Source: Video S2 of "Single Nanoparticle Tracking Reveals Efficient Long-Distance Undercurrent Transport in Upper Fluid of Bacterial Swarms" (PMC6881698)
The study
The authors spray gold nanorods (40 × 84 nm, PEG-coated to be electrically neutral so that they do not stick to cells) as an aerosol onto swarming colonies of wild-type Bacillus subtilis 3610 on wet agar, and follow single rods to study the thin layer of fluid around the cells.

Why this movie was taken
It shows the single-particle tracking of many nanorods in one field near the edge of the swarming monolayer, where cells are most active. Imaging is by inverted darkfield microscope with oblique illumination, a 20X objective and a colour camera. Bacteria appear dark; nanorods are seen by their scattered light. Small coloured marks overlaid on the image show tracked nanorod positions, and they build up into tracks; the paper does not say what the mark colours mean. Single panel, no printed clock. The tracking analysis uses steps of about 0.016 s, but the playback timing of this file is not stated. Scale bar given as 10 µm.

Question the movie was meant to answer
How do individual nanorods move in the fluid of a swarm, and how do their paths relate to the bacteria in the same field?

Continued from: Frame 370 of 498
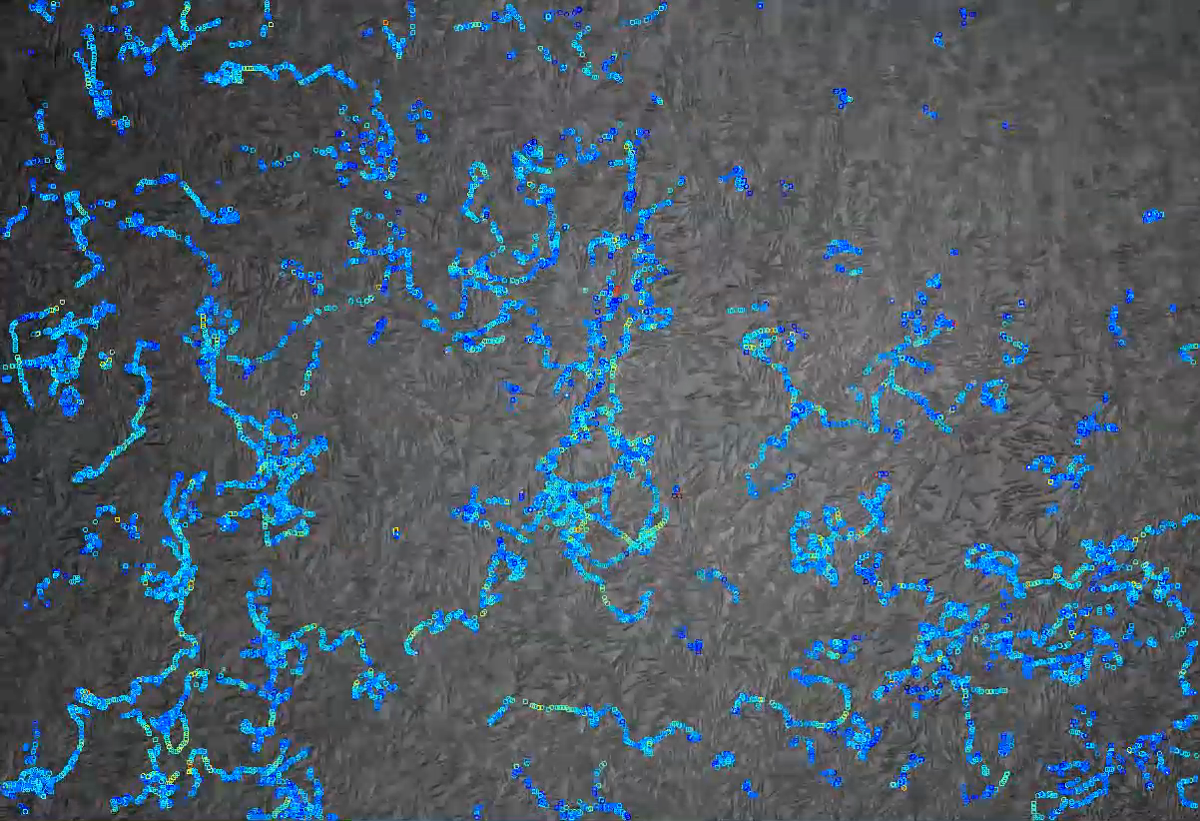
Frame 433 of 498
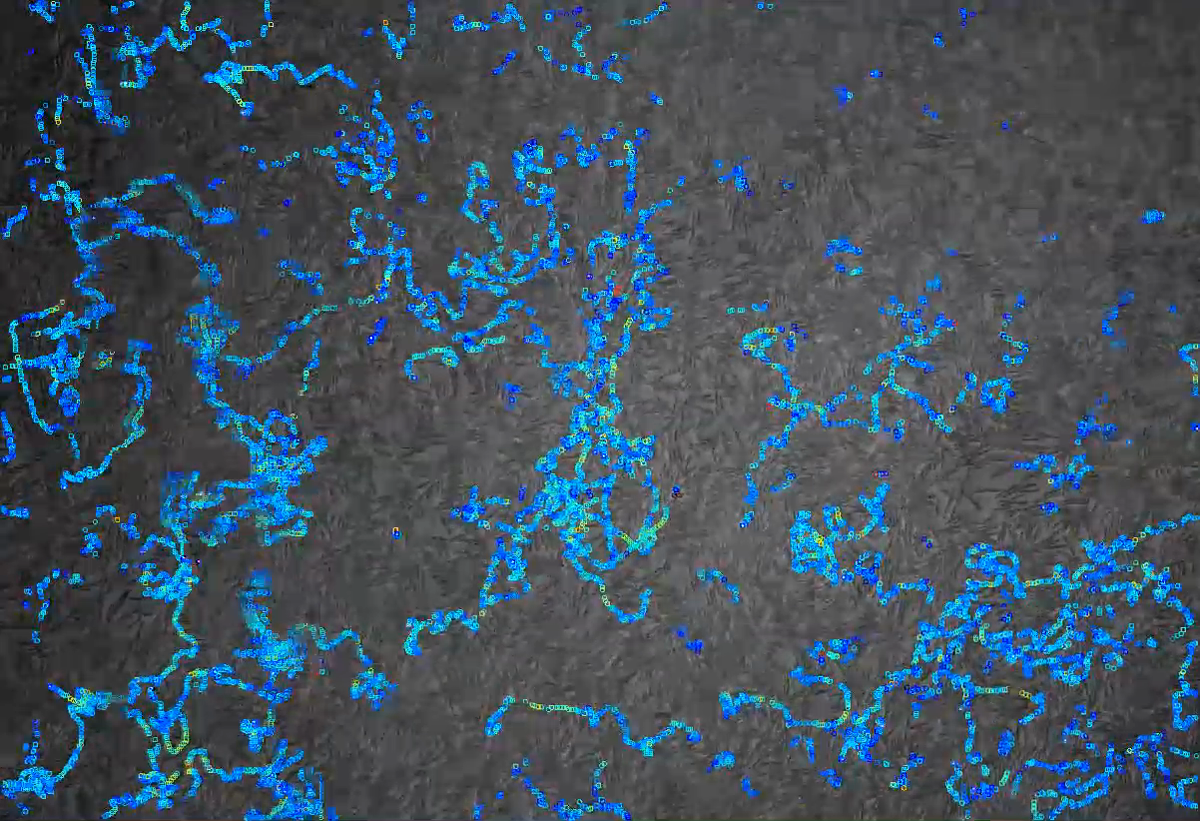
The swarm's film still carries some nanorods toward the darker side of the monolayer, but their paths now bend apart, so local, changing flows probably outweigh the shared bias here. Beyond the loop's darker side, one rod advances steadily that way for about two cell lengths, then arches crosswise, more persistent than free diffusion usually gives. At the darker margin, the rod that had run crosswise now curves back toward the brighter side by about one cell length. Near the brighter side, another rod continues mostly crosswise, and one in the lower tangle bends over into a hook.

A uniform film current would turn all these rods together, so it cannot explain the movement alone. Passing rafts or flagellar jets probably redirect them, with diffusion adding small kinks. Across the field the bias is weaker than at frame 305: rods average about a third of the speed toward the darker side that they had then.

The central loop gains no clear renewed circulation. The cells remain crowded, but none can be matched to a path here, and the smeared older tracks reflect compression.

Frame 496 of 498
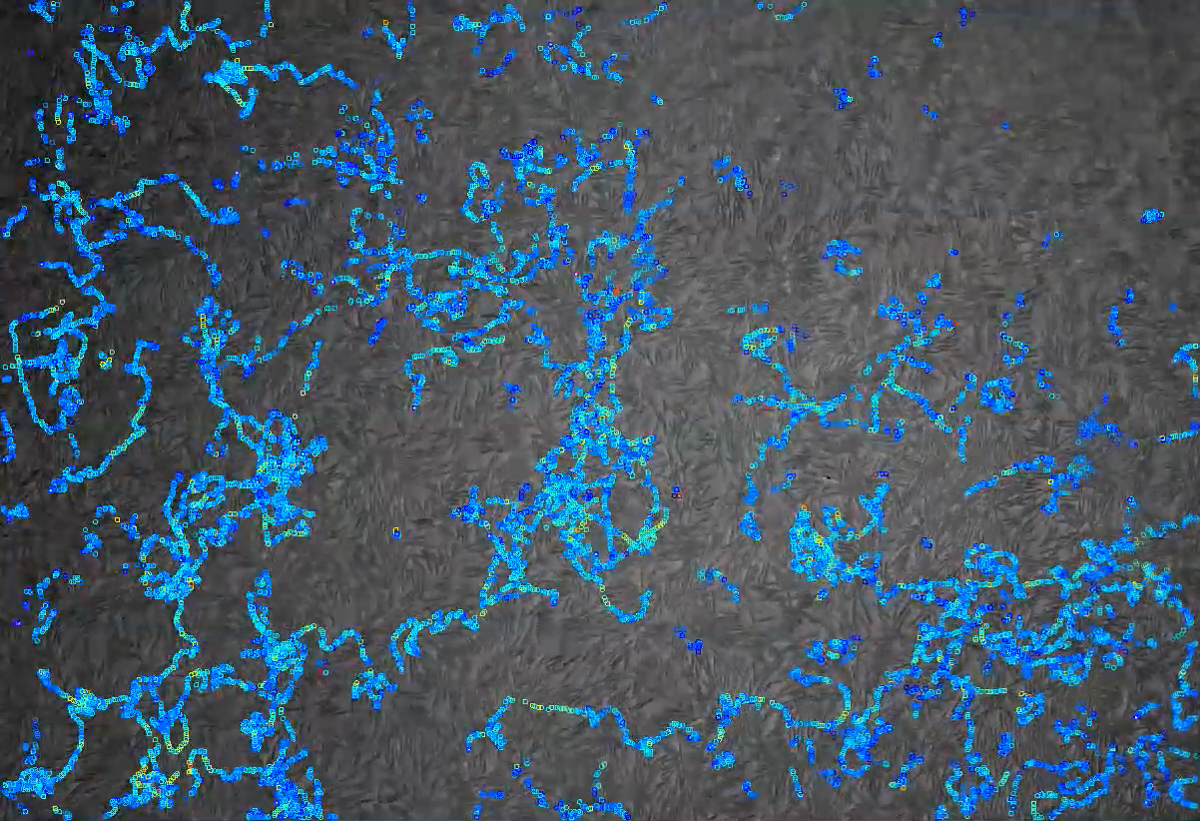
The swarm's film is still carrying nanorods toward the darker side of the monolayer, with local pushes acting on some of them. On the brighter side, a nearly straight run of about two to three cell lengths appears late, after that area had been quiet. Other paths lengthen the same way, including one near the lower edge that now bends downward at its tip and one joining the edge of the lower tangle to an older cluster. The shared bias is weak now, close to what the scatter among rods allows, and it is not stage drift, since the two marked spots that look stuck to the agar still have not moved.

Bias alone does not fit the rod above and to the darker side of the loop, which creeps crosswise by about one to one and a half cell lengths. It lingers around frames 440 to 470, then moves on faster in the last dozen frames, as if a passing raft or flagellar jet had reached it; diffusion could contribute. The central loop shows no renewed circulation.

The cells are sharp and still packed in differently aligned rafts, but the tracks are a record of past positions, so the cells now beside them need not be those that moved the rods.

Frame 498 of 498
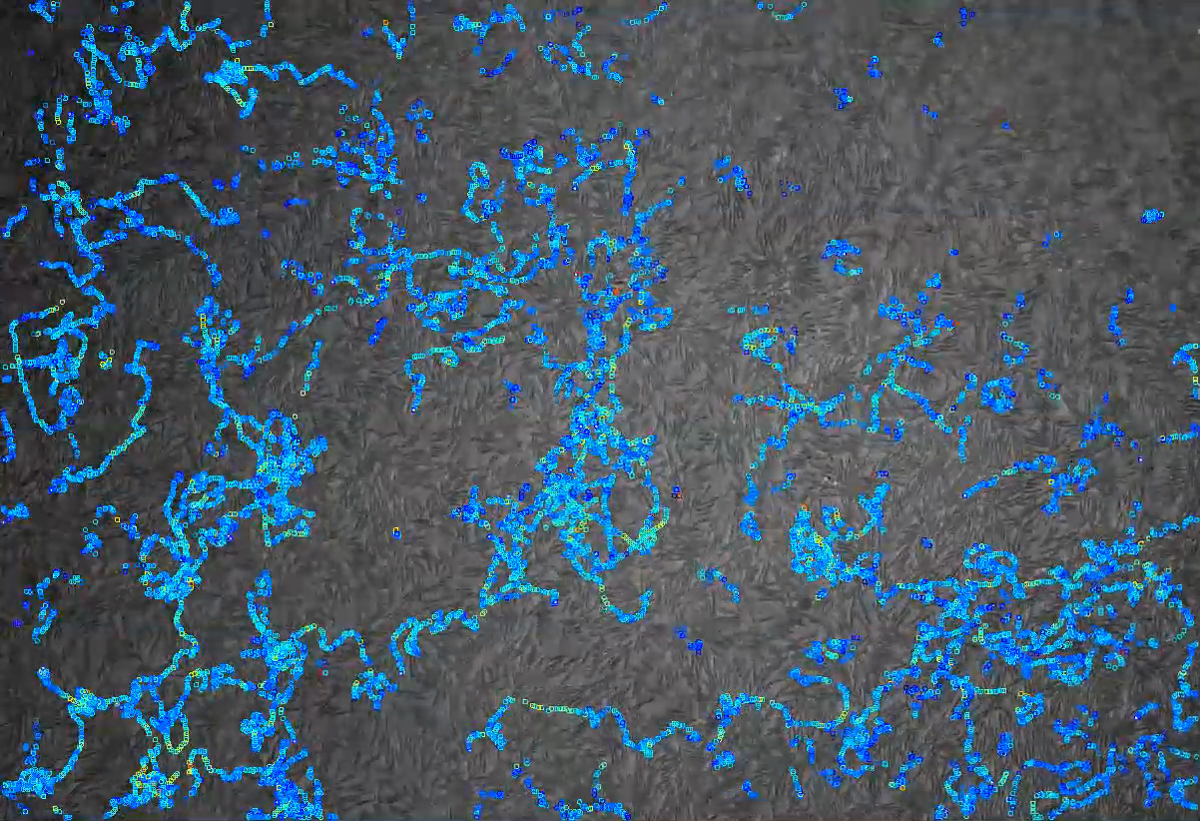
The swarm did not visibly change its stirring over these last two steps. Nanorod tracks keep their overall shape, including the late straight run on the brighter side and the central loop, and the hook near the loop gains at most a small fraction of a cell length, so neither the shared bias nor local pushes gain support.

Beside that late run, two smeared patches resolve into compact clusters of discrete positions as the cells sharpen, a compression refresh rather than new transport. Rods that left such clusters lingered nearby first, as expected for diffusion in weakly stirred film, whereas persistent multi-cell-length runs lie only a few rafts away. The accumulated record therefore best fits Brownian motion plus patchy, changing flow, with a weak bias toward the darker side whose cause is open but is not stage motion.

The cells end as they began, crowded in differently aligned rafts, and no single swimmer was matched to a path here. In the companion movie of the same field, however, rods moved in the same direction as the cells within about one cell length and independently of cells farther off. Local cell motion, or fluid moving with it, is therefore the likeliest driver of the runs.

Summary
A *B. subtilis* swarm moves through a thin surfactant-bearing film, and from other work its rotating flagella should stir that film. Here the cells stay crowded in differently aligned rafts from frame 1 to 498, while nanorods report the fluid. The crowd is not static: in the unmarked companion movie of the same field (Video S1), the cell pattern loses about half its resemblance to itself within four frames of this movie. By frame 30, some rods had travelled two to three cell lengths along bending paths, and others had stayed within about one. By frame 86 several rods outlined a central loop. At least two moved in the same sense, and cells round it circulated slowly that way until about frame 170, so a weak, long-lived vortex is likely; the loop's upper side was closed later, by about frame 305, without it. At frame 235, rods left clusters where they had lingered, arguing against lasting attachment. Rods were biased toward the darker side throughout, most strongly at frames 267–305, while others moved crosswise or turned back (frames 369–433). Playback timing is unstated, so I give frames rather than seconds and cannot give speeds.

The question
Largely answered for direction, not for mechanism. Individual nanorods alternate between local jiggling and persistent, curved runs of several cell lengths, with frequent turns. Frames 30, 235, 369 and 433 show this best, and frame 498 shows the accumulated record. Neighbouring rods can behave differently, so drift alone does not explain the motion.

Rod paths do relate to the bacteria, but only to the nearest ones. Combining these tracks with cell motion in the companion movie, a rod's velocity correlates with that of the cells around it (r about 0.6, against about 0.2 when times are mismatched). The correlation is about 0.5 in a ring centred less than one cell length away, and vanishes at about one and a half. This cannot say whether cells push the rods or both move with the same fluid, and height is not measured. It covers only the central part of the field and about thirty tracks. Driving by flagella remains inferred.

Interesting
1. Tracks run across crowded rafts with few obvious cell-scale detours, yet rods follow the cells next to them. Rods may be carried in fluid among or just above moving cells, rather than in a separate layer. In the paper's movie of floating polystyrene beads, the beads keep their places while cells swarm by, so these rods are probably not held at the air surface. Fairly sure of the coupling, unsure of the height. Test: measure rod height by defocus or holography while tracking labelled cells.

2. Later tracks often overlap or join earlier ones, building branched networks on the darker side and lower brighter side by frame 498, while one upper region stays sparse. Flow may recur along preferred routes, or rods may simply be detected unevenly and paths overlap by chance. Low confidence. Test: compare overlaps with simulated tracks at matched rod density, and seed rods evenly.

3. About seven in ten of the tracks that could be followed ended nearer the darker side than they began. Stage motion is ruled out: two apparently stuck particles keep their places, and cells in the central field have almost no net drift. Film drainage or collective flow related to the advancing edge could cause it. Fairly sure of the bias, unsure of its cause. Test: locate the edge relative to the field, repeat with the field rotated, and compare with non-motile or flagella-paralysed cells.

